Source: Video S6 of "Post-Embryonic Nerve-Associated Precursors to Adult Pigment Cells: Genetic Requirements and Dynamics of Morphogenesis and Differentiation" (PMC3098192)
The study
The authors use marker genes, dye labelling, time-lapse imaging and mutants to ask where the precursors of adult melanophores (black pigment cells) reside in zebrafish larvae, and how these cells behave while the larval pigment pattern is replaced by the adult one.

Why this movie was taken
It is one of the time-lapse movies used to follow pigment-lineage cells directly. It shows a trunk cut from a Tg(mitfa::GFP) larva and kept in culture, in detail at the margin between body and anal fin. The genotype is not stated for this movie; it is probably wild-type. Single panel, greyscale fluorescence; GFP is driven by the mitfa promoter and marks the melanophore lineage and its precursors. Xanthophores (yellow pigment cells) can also autofluoresce weakly in the GFP channel. Red labels in the first frame mark "body" (above) and "fin" (below). Trunks were generally imaged every 20 or 30 min for 18–24 h; the exact timing of this movie is not given. No clock or scale bar.

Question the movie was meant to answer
How do mitfa::GFP+ cells behave around the margin between body and anal fin during imaging?

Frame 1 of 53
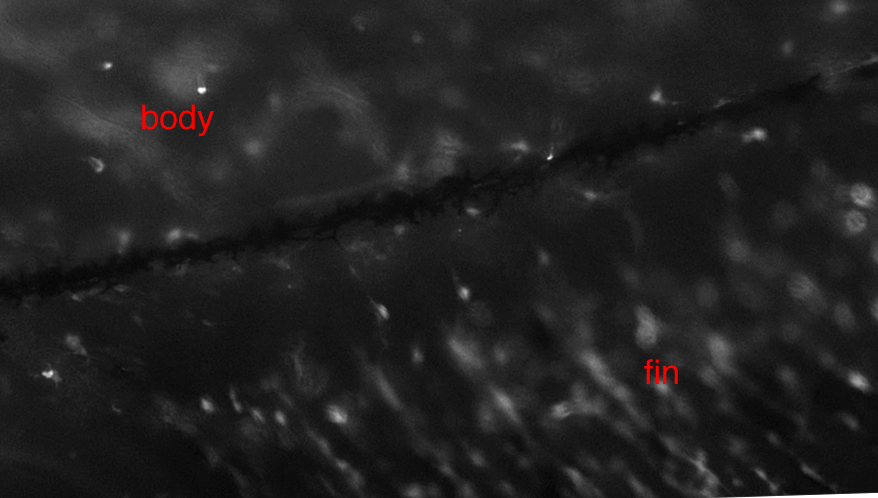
The cultured trunk holds neural crest-derived pigment cells where the flank meets the anal fin, at the stage when zebrafish replace the larval pattern with the adult one. Mitfa encodes the transcription factor that specifies melanophores, so the mitfa::GFP reporter marks unpigmented precursors as well as the melanophore lineage. From other work, adult melanophores arise largely from post-embryonic precursors, which must reach the skin, differentiate and make melanin. The movie asks whether GFP+ cells stay put, divide, or move along or across this body–fin margin.

Larval melanophores probably form the dark band along the margin: its edge carries fine, branched processes, and melanin absorbs light, so it could also hide GFP+ cells beneath it. Small GFP+ cells already lie close to both sides of the band, some compact, others drawn out into thin processes, a shape that suits motile precursors but does not prove movement. Farther into the fin, labelled cells are more numerous and many are elongated in parallel, probably following the developing fin rays and the vessels or nerves beside them. Some larger, rounder, dimmer cells there could be autofluorescent xanthophores. The body side has fewer distinct cells, over diffuse signal from deeper tissue. One frame cannot show direction of travel or where any cell came from.

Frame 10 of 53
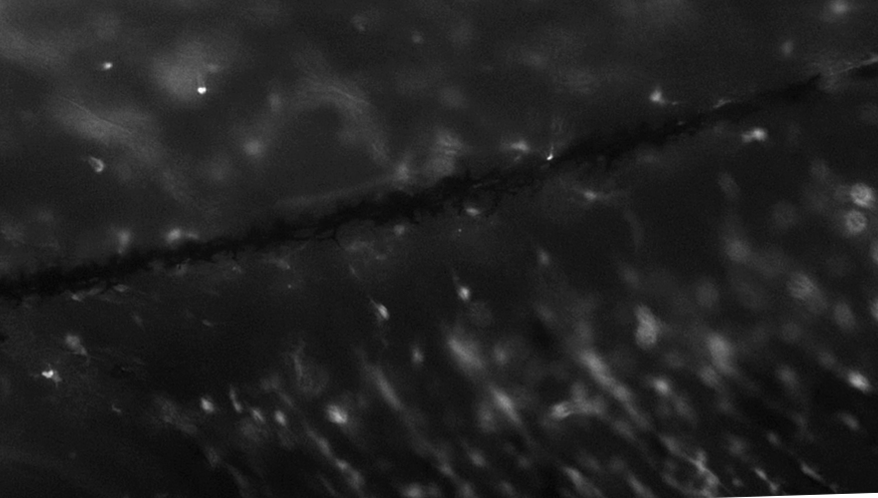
The GFP+ cells and melanophores show no visible change: the same cells sit on both sides of the margin, none has divided or crossed it, and even the fine melanophore processes and the thin tail of the elongated cell just inside the fin keep their exact shape. Nine steps at 20–30 min would span 3 to 4.5 h, long enough for living precursors usually to extend or retract processes and for cultured tissue to settle a little. So complete stillness across body and fin probably means the opening image was held while the labels were shown, with little or no biological time passing. This interval should therefore not be read as evidence that the cells are stationary, and whether they move along or across the margin remains open.

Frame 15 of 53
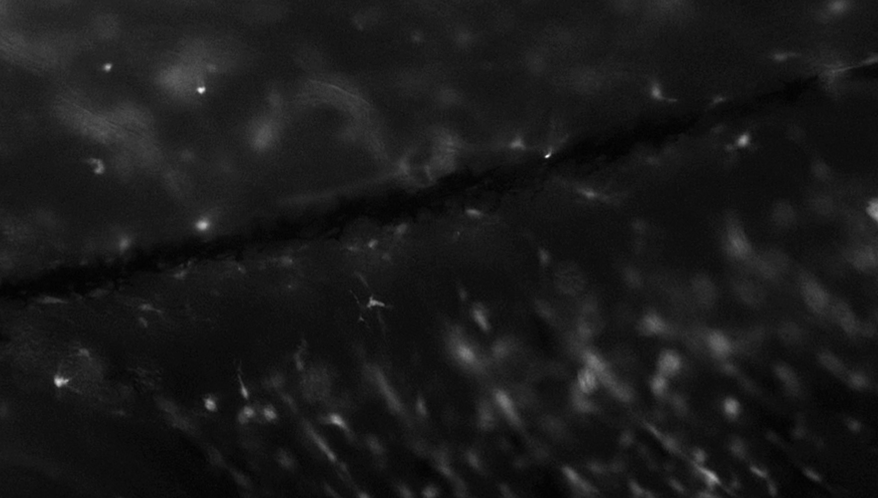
The GFP+ cells are now plainly motile and change shape from one frame to the next, which supports the earlier reading that the opening image was held. On the body side, one cell slides along the melanophore band. It barely moves at first, then stretches out and rounds up farther along, a stretch-and-retract cycle typical of crawling. Just inside the fin, the thin-tailed cell becomes branched with little net travel, probably probing the matrix for adhesion or guidance cues, while a neighbour shifts away from the margin, deeper into the fin. None visibly crosses the margin.

Farther out in the fin, one large labelled body swells and then resolves into two. This could be a division, but two overlapping cells separating would look the same in this blurred tissue. Several small body-side cells hold position, so the movement is not simply tissue drift. The melanophore band stays in place; its fine processes look less distinct, but a focus change could explain that.

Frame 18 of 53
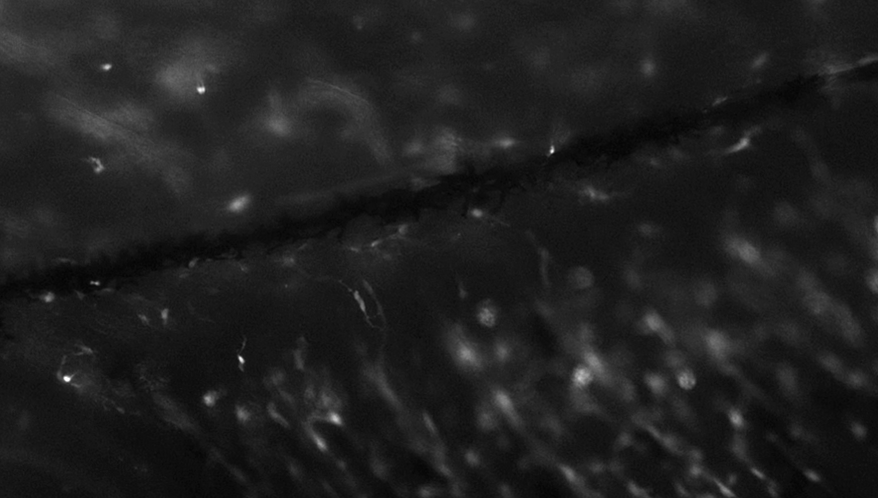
The GFP+ cells keep crawling and remodelling, and one may now be crossing the margin. On the body side, the migrating cell advances in steps along and slightly away from the melanophore band: it stretches, nearly pauses, then moves on. A second, dimmer body-side cell edges toward the band and disappears; in the current frame a small bright pair of spots appears at the band's fin-side edge. It could be the same cell passing into the fin, partly hidden by melanin, but a focus change or a different cell would explain it too.

Just inside the fin, the branched cell narrows and extends long, thin processes, while a cell close to the margin lengthens along it. This switch from branched to polarised shape probably reflects actin-driven protrusion along local matrix or tissue cues. Deeper in the fin, several cells look rounder and speckled; rounding before division is possible, but none visibly divides, and xanthophores, stressed cells or refocusing are alternatives.

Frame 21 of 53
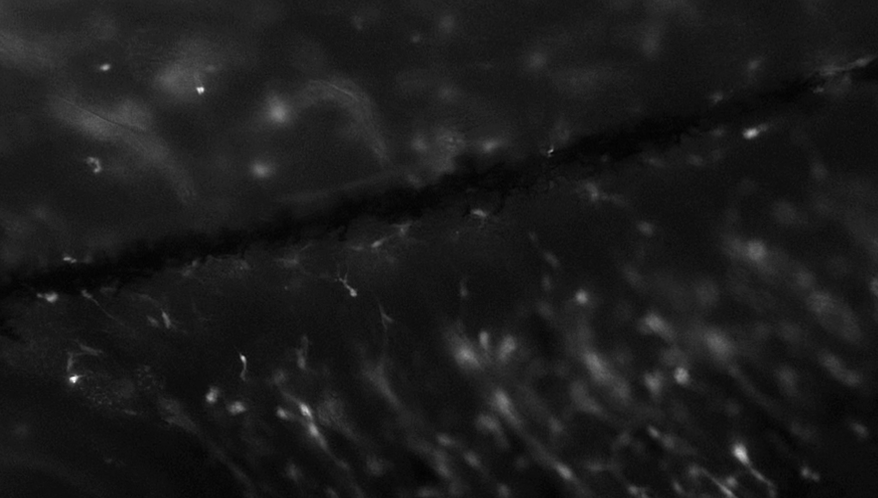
GFP+ cells deeper in the fin now give the best evidence so far for proliferation. The cell that earlier shifted away from the margin has become rounded and speckled, and one step later two smaller bodies stand side by side in its place; they then elongate and separate. This sequence fits mitotic rounding, cytokinesis and daughter spreading, making division more likely than refocusing for this cell, although a dim neighbour beside it could contribute. A second rounded cell merges with a streaked neighbour and is lost from view, so its fate is unclear; another stays round.

Migration continues in more than one direction. The body-side cell moves steadily away from the melanophore band, farther into the flank. Just inside the fin, the polarised cell draws in its long processes and its body shifts toward the margin with short branches leading, probably contracting its rear before probing again. Another cell near the margin goes from stretched to compact.

The bright pair at the band lasted a single frame. A thin process now runs clearly from the band's edge into the fin, but a fainter one lay there before the dim flank cell vanished. A different cell, already at the edge or under the melanin, therefore explains it at least as well as a crossing.

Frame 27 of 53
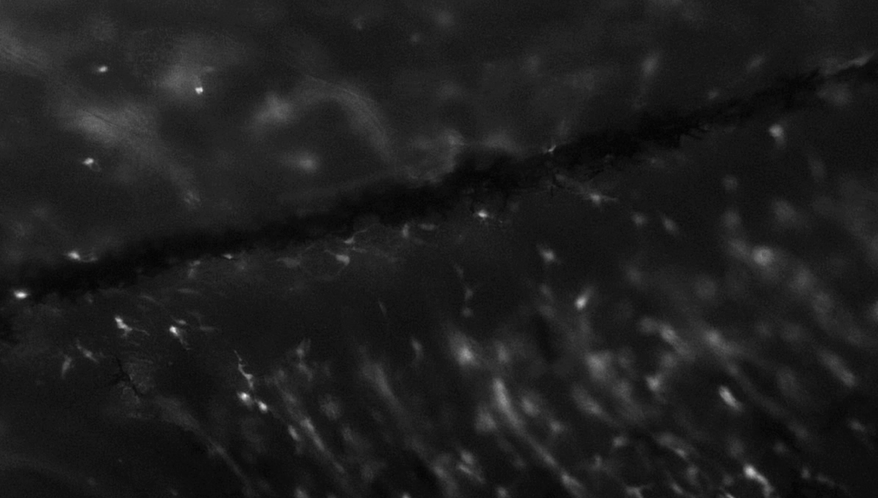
A GFP+ precursor now clearly leaves the margin for the fin. The thin process seen earlier leads the way: the cell body brightens beside the melanophore band, moves down it over successive frames and ends compact, with short branches. This looks like polarised crawling, probably by actin protrusion ahead and rear contraction. It strengthens the case for fin entry, but the cell could have started on the fin side or under the melanin, so a body origin is still unproven.

Not all cells share this heading. A neighbour shifts deeper into the fin, the polarised cell keeps moving toward the margin, and another slides along it. The flank cell stops heading into the flank and runs parallel to the margin, more slowly, pausing only in the last steps.

The two presumed daughters do not spread apart at random: both turn deeper into the fin and travel along the ray axis, one ahead of the other. Elsewhere, two other fin cells spread, contact a thin cell and end as compact bodies beside it. One very bright fin cell rounds up, shrinks to faint fragments within a step and vanishes while its close neighbours stay sharp, so it probably died rather than left focus. Nearby, a dark branched shape becomes distinct, possibly a melanophore dispersing its melanin or coming into focus.

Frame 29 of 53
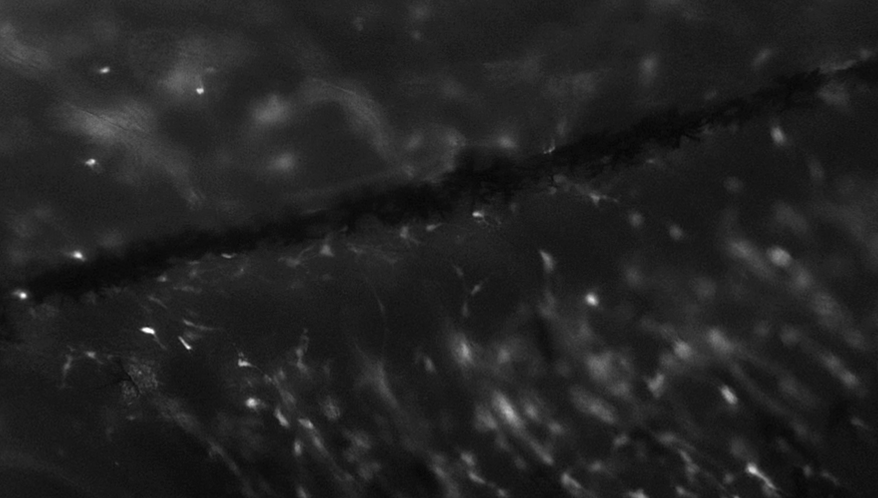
GFP+ cells just inside the fin show the crawling cycle clearly, in different directions. The brightest goes from branched to a spindle with one thin process pointing deeper and along the fin, then its body moves that way as the process shortens. This fits a leading protrusion that anchors and pulls the cell forward. Its neighbour stretches into a narrow rod, shifting only slightly deeper, while another labelled cell slides along and toward the melanophore band. None visibly crosses the margin. In the flank, the cell that had been running along the margin now backtracks part of the way, so its heading is not fixed either.

The two compact cells beside the thin cell now part: one stays rounded while the other elongates and moves deeper, as expected of separate, motile cells. The thin cell that touched them draws in its long process and becomes compact with short branches, so that contact was brief.

Around the isolated melanophore, speckled signal becomes clearer as its dark branches thin. Melanosome redistribution could expose GFP, but an overlapping autofluorescent xanthophore or refocusing could look similar.

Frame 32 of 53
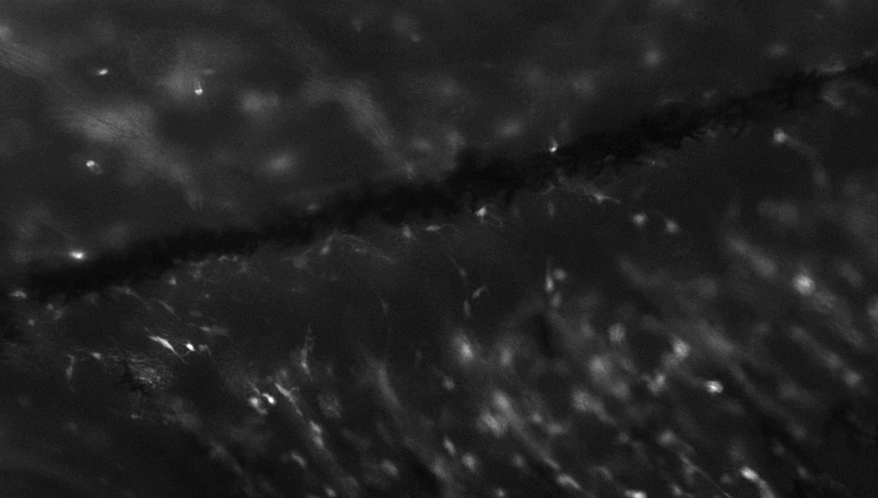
GFP+ cells in the fin keep crawling both ways along the same axis, probably guided by ray-aligned tissue rather than by one common attractant. One bright cell moves steadily deeper, becoming rounder and dimmer as it spreads or leaves focus; a large rounded cell travels the same way, while another bright cell shifts back toward the margin and turns across the axis. Nearer the margin, the thin cell sends a long process deeper and its body follows, repeating the extend-and-pull cycle, while the rod-shaped cell rounds up and nearly stops.

The two cells that parted after touching the thin cell come back side by side, so their separation was temporary. A spindle-shaped fin cell loops, then resolves into several small bodies: branching, fragmentation or overlapping cells are all possible.

A GFP+ cell brightens at the band's flank-side edge, perhaps emerging from beneath melanin, but no full crossing is visible. The other flank cells barely move.

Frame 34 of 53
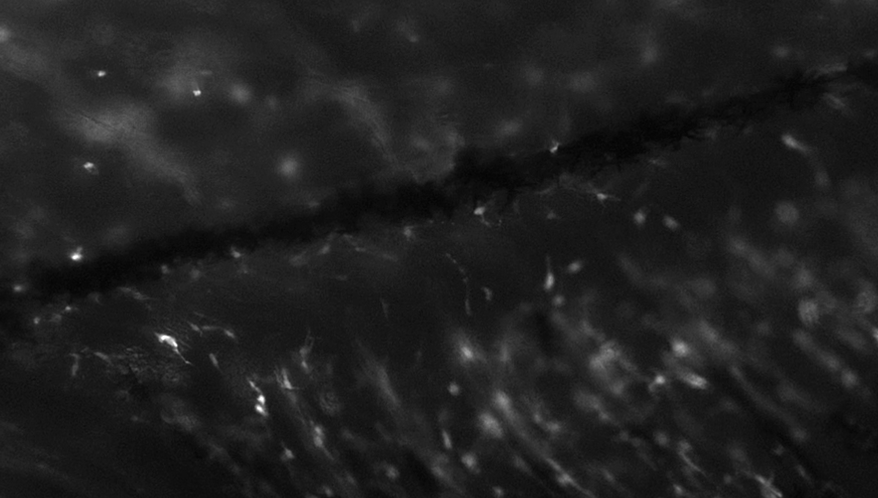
GFP+ cells in the fin meet, part and re-aim within a few steps, so local contact probably shapes their paths as much as any long-range cue. Just inside the fin, a compact bright cell stretches, slides alongside its elongated neighbour and then appears with it as one bright body trailing a thin process. They have probably overlapped; fusion would be unusual. Farther along, two touching cells separate: one stays as a spindle along the ray axis, while the other moves sideways and slightly toward the margin, as in contact repulsion or daughters parting. The pair that had come back side by side stays together but turns end to end.

Deeper in the fin, the large rounded cell broadens, becomes speckled and dims as it shifts away from the margin, which fits spreading or defocus. Near the margin, another cell's body stretches into its long process, pointing deeper.

Two small cells on the fin side now sit right against the melanophore band. One has moved up to it from just inside the fin; the other, long stretched along the band's edge, gathers into a compact body there. The flank cells nearly hold position, and the one at the band's edge only becomes branched. No cell has yet crossed.

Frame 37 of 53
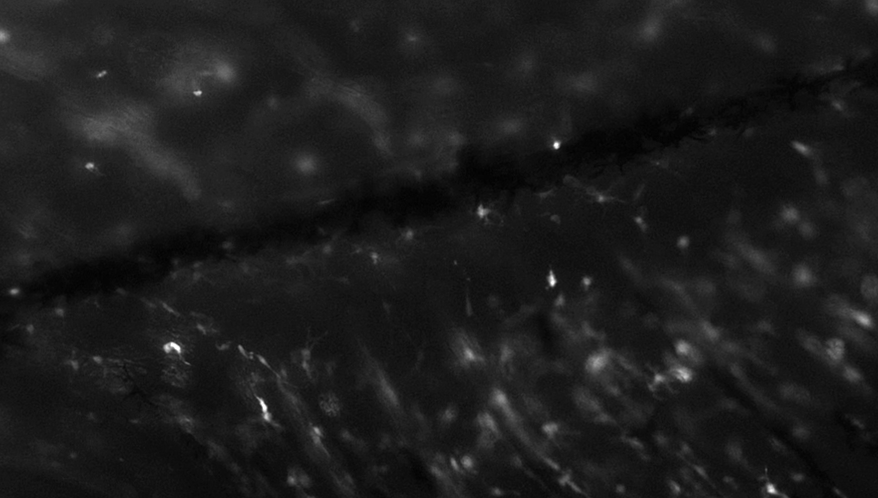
Two GFP+ cells now leave the fin-side edge of the melanophore band and move onto the band itself, heading for the body. Each stays visible as a small, increasingly blurred spot over the melanin and is near the middle of the band by the end. They probably crawl just above or between the melanophores, since melanin does not hide them completely.

Elsewhere in the fin, cells mostly pull in and re-aim. Just inside the margin, one spindle holds a process toward the band, then withdraws it abruptly and becomes compact; its neighbour rounds up too. This fits retraction, probably driven by actomyosin contraction. The end-to-end pair merges into one elongated body. The brightest body near the isolated melanophore lengthens, shows two lobes, then curves; it is probably still the two overlapped cells, so no division is needed.

Deeper, a speckled cell streaks out along the ray axis, moves away from the margin and rounds again, consistent with ray-guided crawling, though it may be a xanthophore. A dim round cell gains a companion that first appears apart from it, favouring a passing neighbour over division.

One flank cell beside the band vanishes within a single step, without displacement, so death or loss of focus is possible. Farther along, another flank cell reaches down to the band's flank-side edge.

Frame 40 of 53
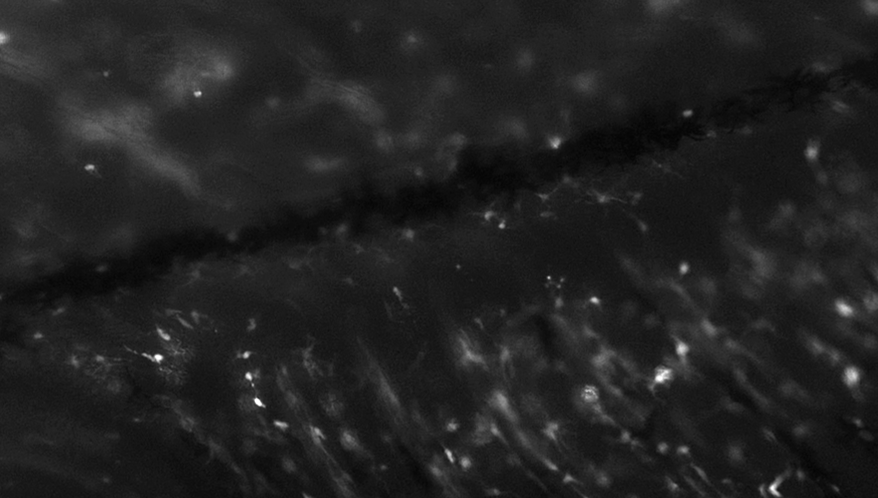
One GFP+ cell in the fin appears to die while another continues across the melanophore band toward the body. Just inside the margin, the compact bright cell rounds up, then breaks into small specks that fade over two steps. Neighbours at the same place stay sharp and equally bright, so apoptosis fits better than defocus, and no full-sized daughters remain. Its neighbour survives, stretching, then contracting slightly deeper in the fin.

The crossing cell moves from mid-band to near the band's flank-side edge, visible at every step. The second cell on the band instead turns and slides along it, so reaching the margin does not commit a cell to crossing. On the flank side, a cell brightens at the band's edge, where a process had reached before.

Beyond the isolated melanophore, a spindle shortens, then two joined bodies appear and separate along the ray axis. This is probably the earlier pair parting after overlap, not a division. The curved body beside this melanophore likewise resolves into two cells, one with a thin process toward the margin.

Deeper in the fin, one speckled cell elongates and becomes compact as it moves away from the margin, while another travels toward it, so ray-aligned tissue probably sets the axis without fixing direction.

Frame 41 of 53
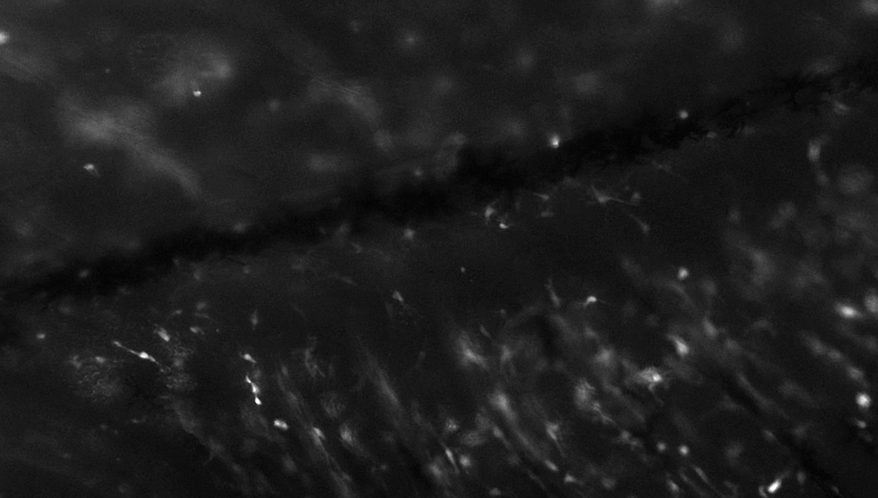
A GFP+ cell that started on the fin side reaches the flank-side edge of the melanophore band in this step, all but completing a crossing from fin to body. A second cell keeps sliding along the band without leaving it. The main flank cells hold position.

In the fin, cells change shape within this single step, mostly without travelling far, as expected of quick protrusion and retraction. Beside the isolated melanophore, the compact cell stretches into a spindle with a thin process toward the margin. Lacy, speckled patches nearby sharpen, perhaps spread xanthophores coming into focus. Deeper in the fin, one bright cell moves farther from the margin along the ray axis, exposing a dim body where it had been. A passed neighbour or a daughter could explain this. Other cells there elongate or broaden nearly in place.

One of the two recently parted bodies is now joined by a bright strand to a different cell nearer the margin, so brief contact between neighbours is common here. The specks of the fragmented cell are gone, and a dim neighbour that already lay just deeper in the fin stretches into the space as a thin branched cell.

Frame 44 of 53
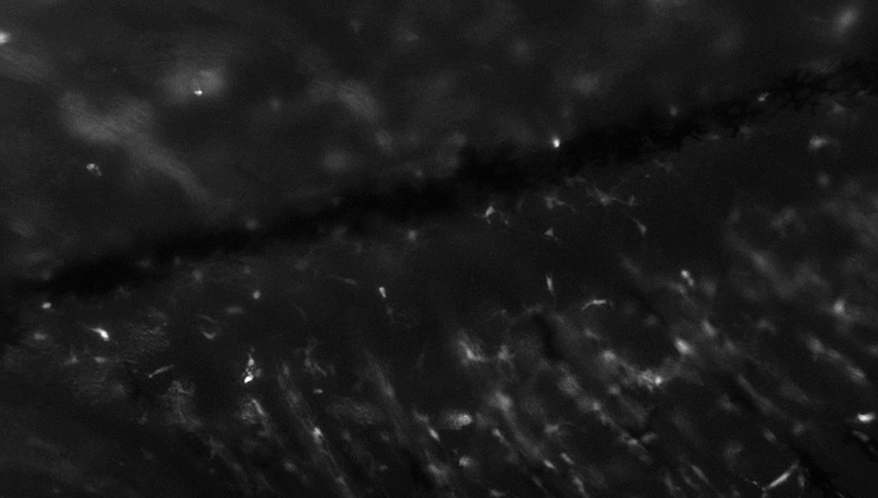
A GFP+ cell now completes a crossing from the fin side to the flank side of the melanophore band, so traffic at this margin is not only from body to fin. It comes to rest at the flank-side edge, having been visible throughout its passage over about seven steps. The cell sliding along the band fades from view there, and another spot appears on the band.

Several cells just inside the fin also head toward the margin, while one beside the band leaves it. The spindle by the isolated melanophore had pointed a thin process toward the band. Its body follows over successive steps and ends compact, completing the extend-and-pull cycle. A nearby small cell also approaches the margin, mostly in the last step. Close to the band, one of two neighbouring cells separates and glides along the margin and slightly deeper into the fin, fastest midway, while the other stays.

Between these movers, a compact cell breaks into bright specks and is gone one step later, probably another death; a second cell deeper in the fin shrinks to faint pieces. One of the strand-linked bodies draws back toward the margin into a tight cluster with a neighbour, leaving its former partner behind as a spindle. In the outer fin, a bright cell extends into a forked spindle and a round one elongates.

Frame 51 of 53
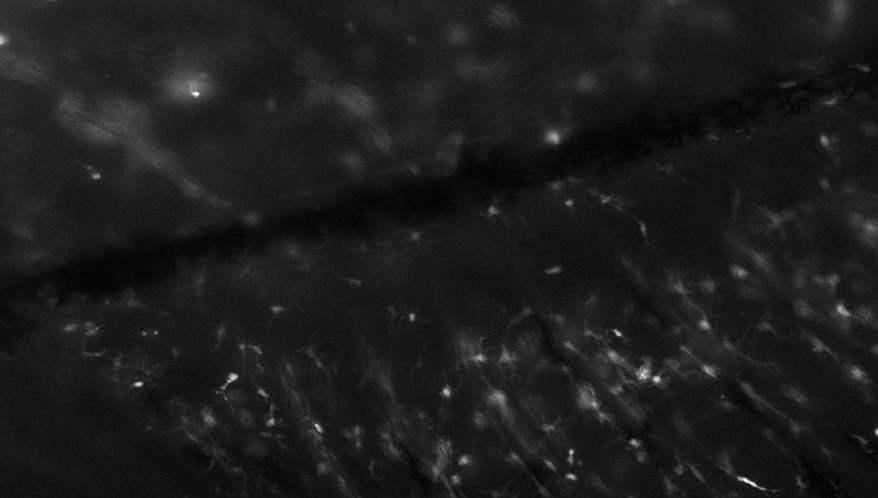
GFP+ cells in the fin keep alternating between stretching and contracting, and ray-aligned tissue again seems to steer some of them. One cell just inside the fin moves steadily deeper and along the margin, while the spindle by the isolated melanophore shortens, shifts toward its dark branches and ends compact. Farther out, a very bright cell first slides across the ray axis, then slows and extends a long process along it, probably following local matrix.

The tight cluster stretches toward the margin, resolves into two stacked bodies, then parts into separate cells with beaded, branching processes. Neighbours in transient contact explain this well, though a division within the cluster is possible.

The bright spindle nearest the melanophore band rounds up, breaks into lumps and loses most of its brightness within about two steps, while nearby cells stay sharp. Dying is the likeliest reading, since no clear daughters remain.

Flank cells are not all still. The cell that crossed stays at the band's flank-side edge. Farther along, the cell that had come to this edge from the flank side appears to move back into the flank, blurring as it goes, so it probably visited the margin without crossing. Another slides along the edge as a thin spindle.

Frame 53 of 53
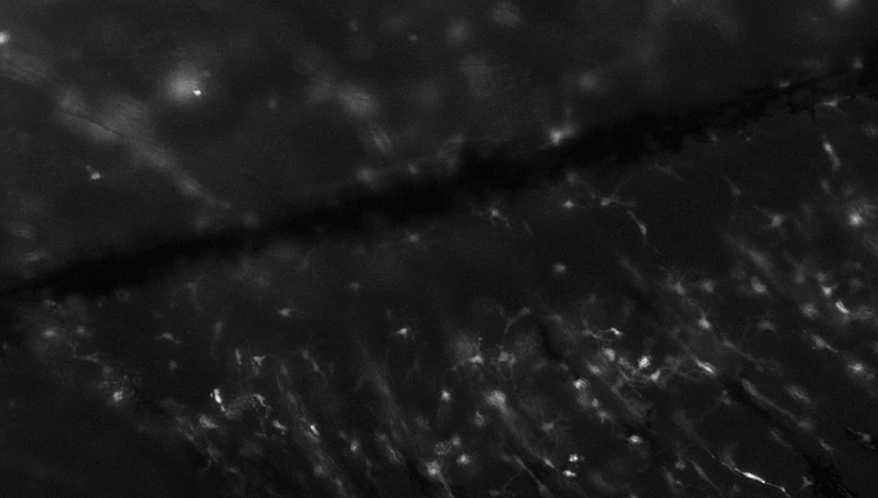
GFP+ cells just inside the fin are still remodelling at the last frame, so the cultured tissue still supports motility. The brightest cell near the isolated melanophore pulls its body along its beaded process, away from the margin, then lengthens and points a new process elsewhere, probably by rear contraction and fresh protrusion. A neighbour shown as two spots becomes a single spindle, then a thin branched form. The spots were therefore probably two thick parts of one cell, not daughters. Beside the melanophore, the speckled patch shrinks, and the compact cell shifts onto it and turns lumpy, perhaps by overlap.

Flank cells barely travel in these steps, and the cell that crossed from the fin side remains at the band's flank-side edge. A round cell appears at the band's fin-side edge for one frame, then is lost, so entry is unproven.

Overall, GFP+ cells here migrate along, toward and away from the margin. One moves deeper into the fin from the band's edge and another crosses the band from fin to flank, but no complete body-to-fin crossing can be traced. Division remains likely for one early pair, and several cells fragment and disappear.

